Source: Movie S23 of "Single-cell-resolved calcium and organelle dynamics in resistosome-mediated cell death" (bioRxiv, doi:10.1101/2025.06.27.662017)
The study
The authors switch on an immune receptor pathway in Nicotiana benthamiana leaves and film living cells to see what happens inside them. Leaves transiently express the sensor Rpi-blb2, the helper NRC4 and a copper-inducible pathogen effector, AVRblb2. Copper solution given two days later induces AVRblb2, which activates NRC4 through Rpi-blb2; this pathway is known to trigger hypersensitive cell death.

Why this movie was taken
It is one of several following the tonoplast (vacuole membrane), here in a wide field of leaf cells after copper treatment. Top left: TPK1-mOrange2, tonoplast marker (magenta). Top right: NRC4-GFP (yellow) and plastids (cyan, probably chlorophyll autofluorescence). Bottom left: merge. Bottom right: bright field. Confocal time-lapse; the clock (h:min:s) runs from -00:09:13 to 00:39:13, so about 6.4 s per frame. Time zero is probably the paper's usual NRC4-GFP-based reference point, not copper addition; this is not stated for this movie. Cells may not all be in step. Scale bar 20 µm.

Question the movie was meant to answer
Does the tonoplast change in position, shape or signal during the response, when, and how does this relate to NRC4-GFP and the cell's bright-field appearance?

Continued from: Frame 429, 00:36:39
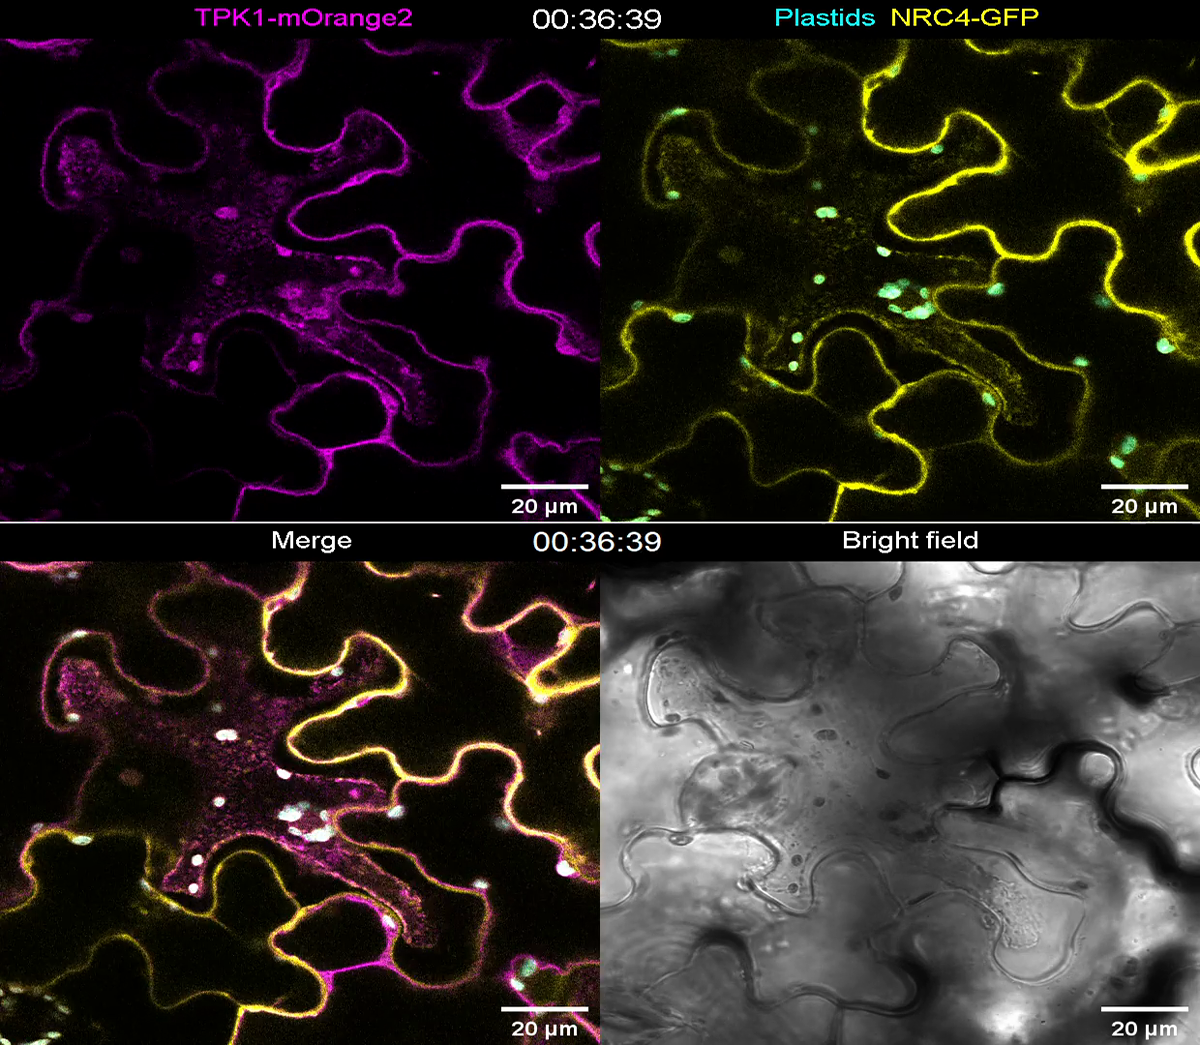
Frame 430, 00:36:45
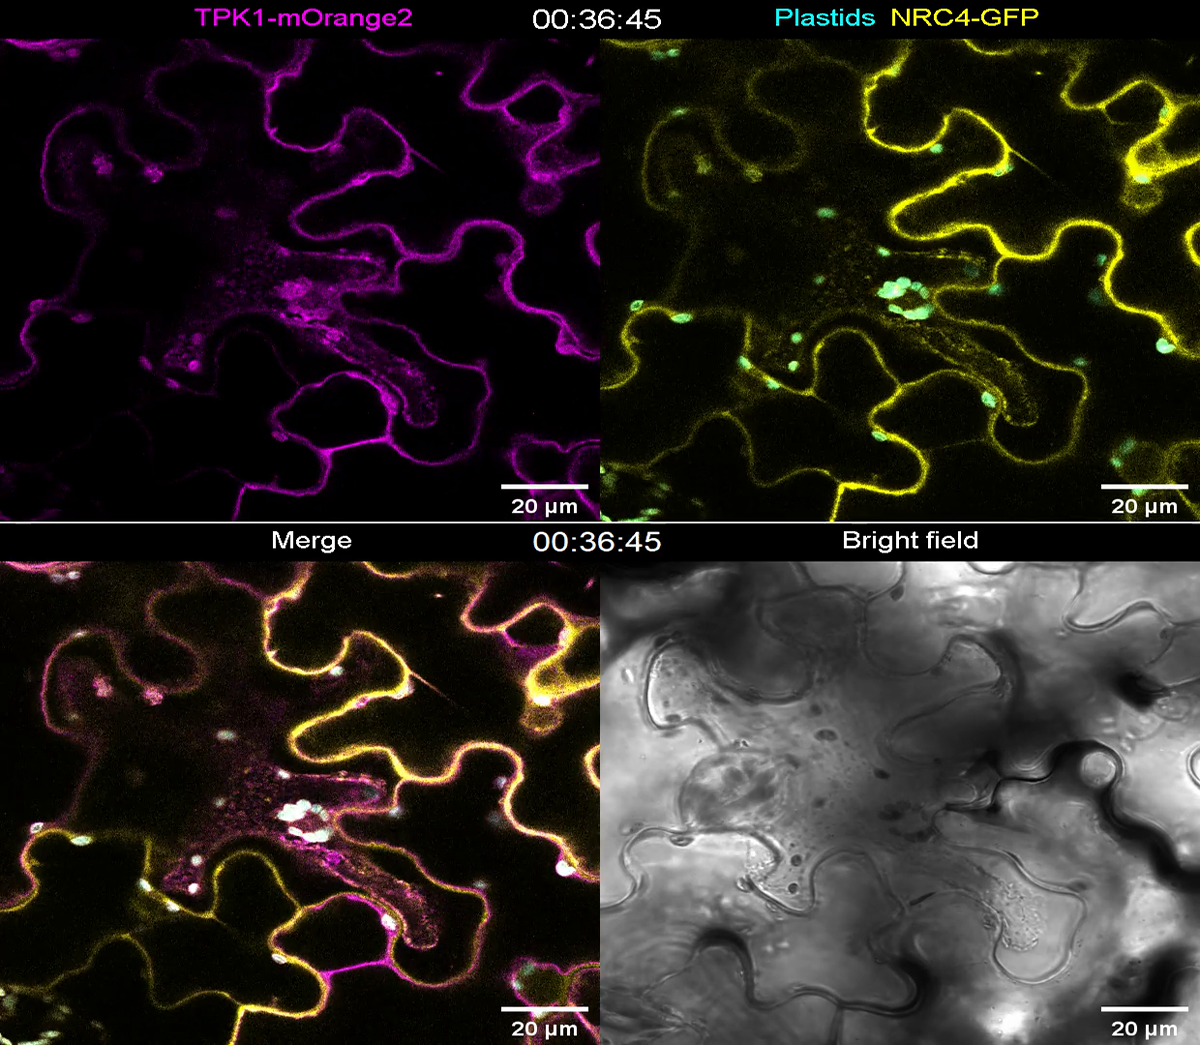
The large left-hand cell stays shrunken, with no new step toward tonoplast rupture in these six seconds. Plastids and outlines switch across the field, so this is refocusing: speckles leave the cell's upper half, and the two granular bodies return for a third time. One is where it was; the other lies about 5 µm from its place two minutes ago, as expected of a loose clump drifting slowly.

This depth shows the withdrawn protoplast more clearly. In the lower-right lobe, TPK1 and NRC4-GFP trace a closed, beaded rim around the retracted tip, with patchy TPK1 inside and a dark gap outside. Some of the earlier haze was therefore probably the surface layer seen face-on, although the patches still allow a crumpled or fragmented tonoplast. Plastids ring a rounded body nearby, probably the nucleus, which now looks smaller than before time zero. Perinuclear plastid clustering occurs in other immune responses of this species, where actin helps to hold it (PMC5815851). Here several plastids already flanked this nucleus early on, so shrinkage may only have tightened the ring and brought it into the section.

The upper right-hand neighbour shows a thin strand projecting from its wall into a dark vacuole; it is what remains of the spanning strand that detached.

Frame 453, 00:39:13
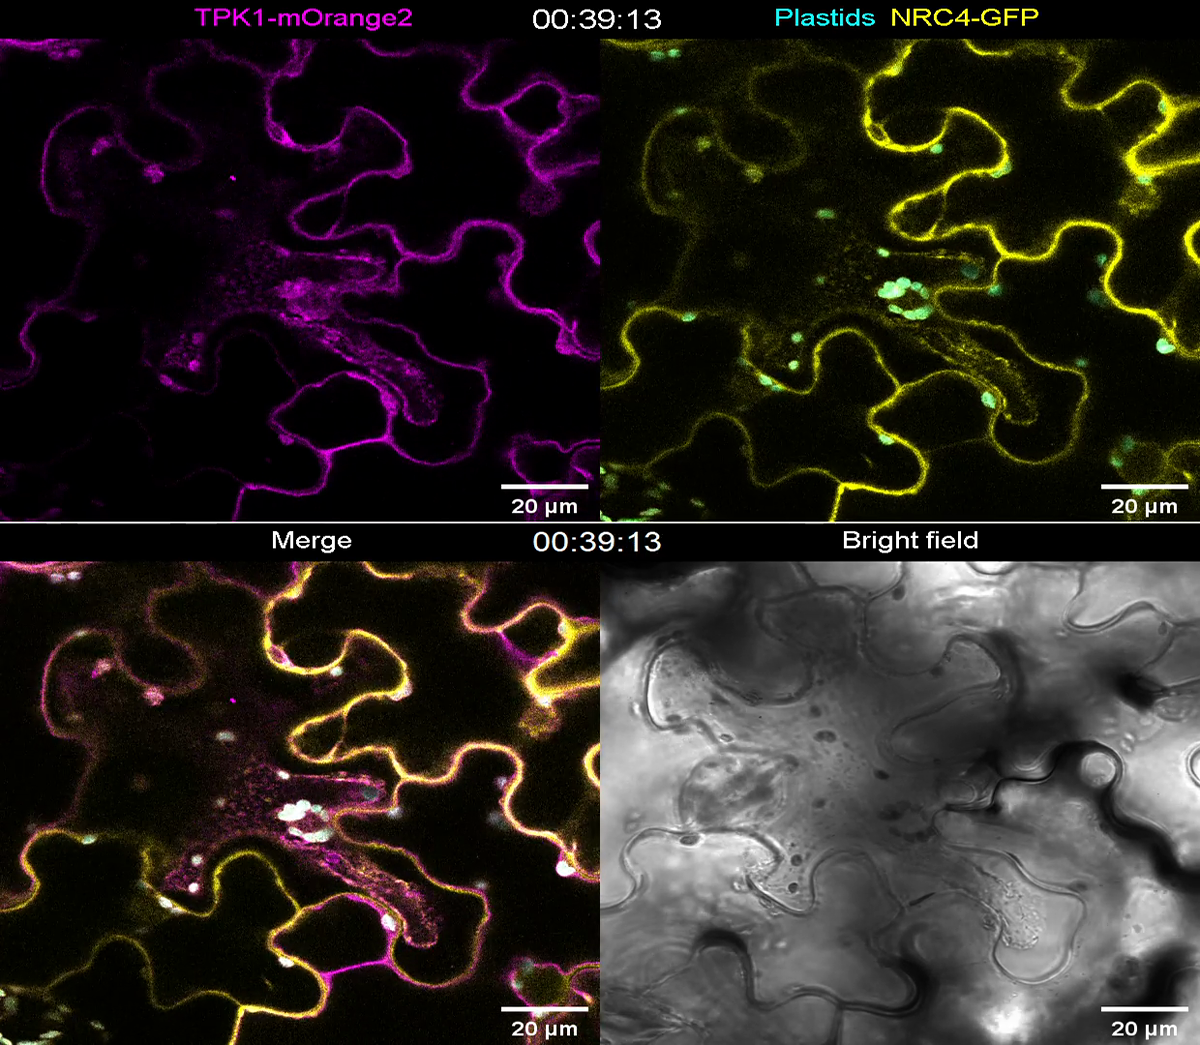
The large left-hand cell ends the movie shrunken and without streaming, but with TPK1-bearing membrane still visible. Apart from brief refocusing around 37:00, its plastids hold their places around the probable nucleus and elsewhere. The beaded rim of the retracted tip still creeps inward by roughly 0.3 µm, and one granular body drifts slowly in the upper-left lobe; both are too slow for motor-driven streaming and fit passive shrinkage and drift in a dying or dead cell. The patchy TPK1 signal could be crumpled or vesiculated membrane. Rupture cannot be excluded, since no vacuolar content marker is present.

The upper right-hand neighbour shows the contrast. Spurs in its upper lobe join into a bridge by 37:36, which collapses by 38:21 to a small pocket on the wall. A strand spans the next lobe from 37:36 and persists, while the thin projecting strand shortens and disappears. Its vacuole stays dark.

Across the movie, tonoplast remodelling continues in neighbours without visible rupture. One cell instead stops moving and loses its strands around time zero, turns speckled within minutes, and shrinks from its wall some seventeen minutes later, without lasting NRC4-GFP enrichment that can be distinguished at its edge.

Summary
In these epidermal cells, turgor normally presses cytoplasm thinly between tonoplast and wall. Activated NRC4 is known from other work to form a membrane-associated resistosome that promotes calcium entry and death. Before time zero, TPK1 lines the dark vacuoles, NRC4-GFP is mostly continuous along cell edges, and cytoplasmic strands sleeved in tonoplast cross the vacuoles of both the large left-hand cell and its neighbours.

The left-hand cell then goes through a sequence. Its movement falls between about -03:30 and -02:00 and its strands bead and retract. Its nuclear outline disappears by about 01:10. Its layer turns speckled in TPK1 and NRC4-GFP from about 02:00 and then stays arrested. From about 15:55 its surface layer and a TPK1 haze fill the section over two minutes. Near 17:30 its protoplast leaves the wall, probably by losing ions and water through a leaky plasma membrane. The gap reaches about 4 to 12 µm by 23:15, and the tip still creeps at about 0.2 µm per minute afterwards. Neighbours keep dark vacuoles and remake strands to 39:13.

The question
Partly answered. In one cell the tonoplast changes in two stages: strands are lost and the membrane becomes speckled around time zero, without visible rupture; then, from about 16 to 18 minutes, TPK1 fills the interior and withdraws with the cytoplasm, becoming patchy and crumpled (23:15, 33:45, 39:13). Bright-field walls hold, while granular contents appear from about 17 minutes. TPK1-bearing membrane remains, but vesiculation or rupture at the second stage is unresolved without a vacuolar marker. The change near 16:30 is not refocusing; the flips at 32:28, 34:17–34:24 and 36:39–36:45 are. NRC4-GFP becomes speckled and withdraws together with TPK1, so NRC4 puncta cannot be singled out. Arrest at the clock's zero suggests that zero was set on this cell, which the movie does not state. In neighbours, the tonoplast only remodels reversibly.

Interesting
1. Movement stops about 17 to 20 minutes before the protoplast leaves the wall, so loss of motility and loss of turgor are separate steps. Sure of the order, unsure of the cause; calcium entry and actin loss are candidates. Test with actin and calcium markers in the same cell.

2. The shrinking cell's gap stays dark while its interior gains a TPK1 haze. It may lose water and ions before much protein, and its vacuole may have ruptured, or its surface may simply have sunk into view. Moderately sure of the first, because a weak leak or diluted GFP would be missed; unsure of the second. Test with a plasma membrane marker, propidium iodide, a vacuolar dye and z-stacks.

3. Plastids flank the left-hand cell's nucleus from the start and form a ring around a smaller rounded body by about 18 minutes. Perinuclear clustering is known in other immune responses of this species (PMC5815851), but shrinkage may have only tightened an existing group. Fairly sure of the ring, unsure of its cause. Test with a nuclear marker, z-stacks, actin inhibitors and osmotic plasmolysis without effector.

4. One cell dies while adjoining cells keep remaking strands, although its NRC4-GFP edge looks no brighter than theirs. Death may depend on unseen effector or receptor levels, or on cell-specific thresholds. Sure of the asynchrony, unsure of the cause. Test by tagging AVRblb2 and Rpi-blb2 and imaging calcium in the same cells, with a no-copper control.

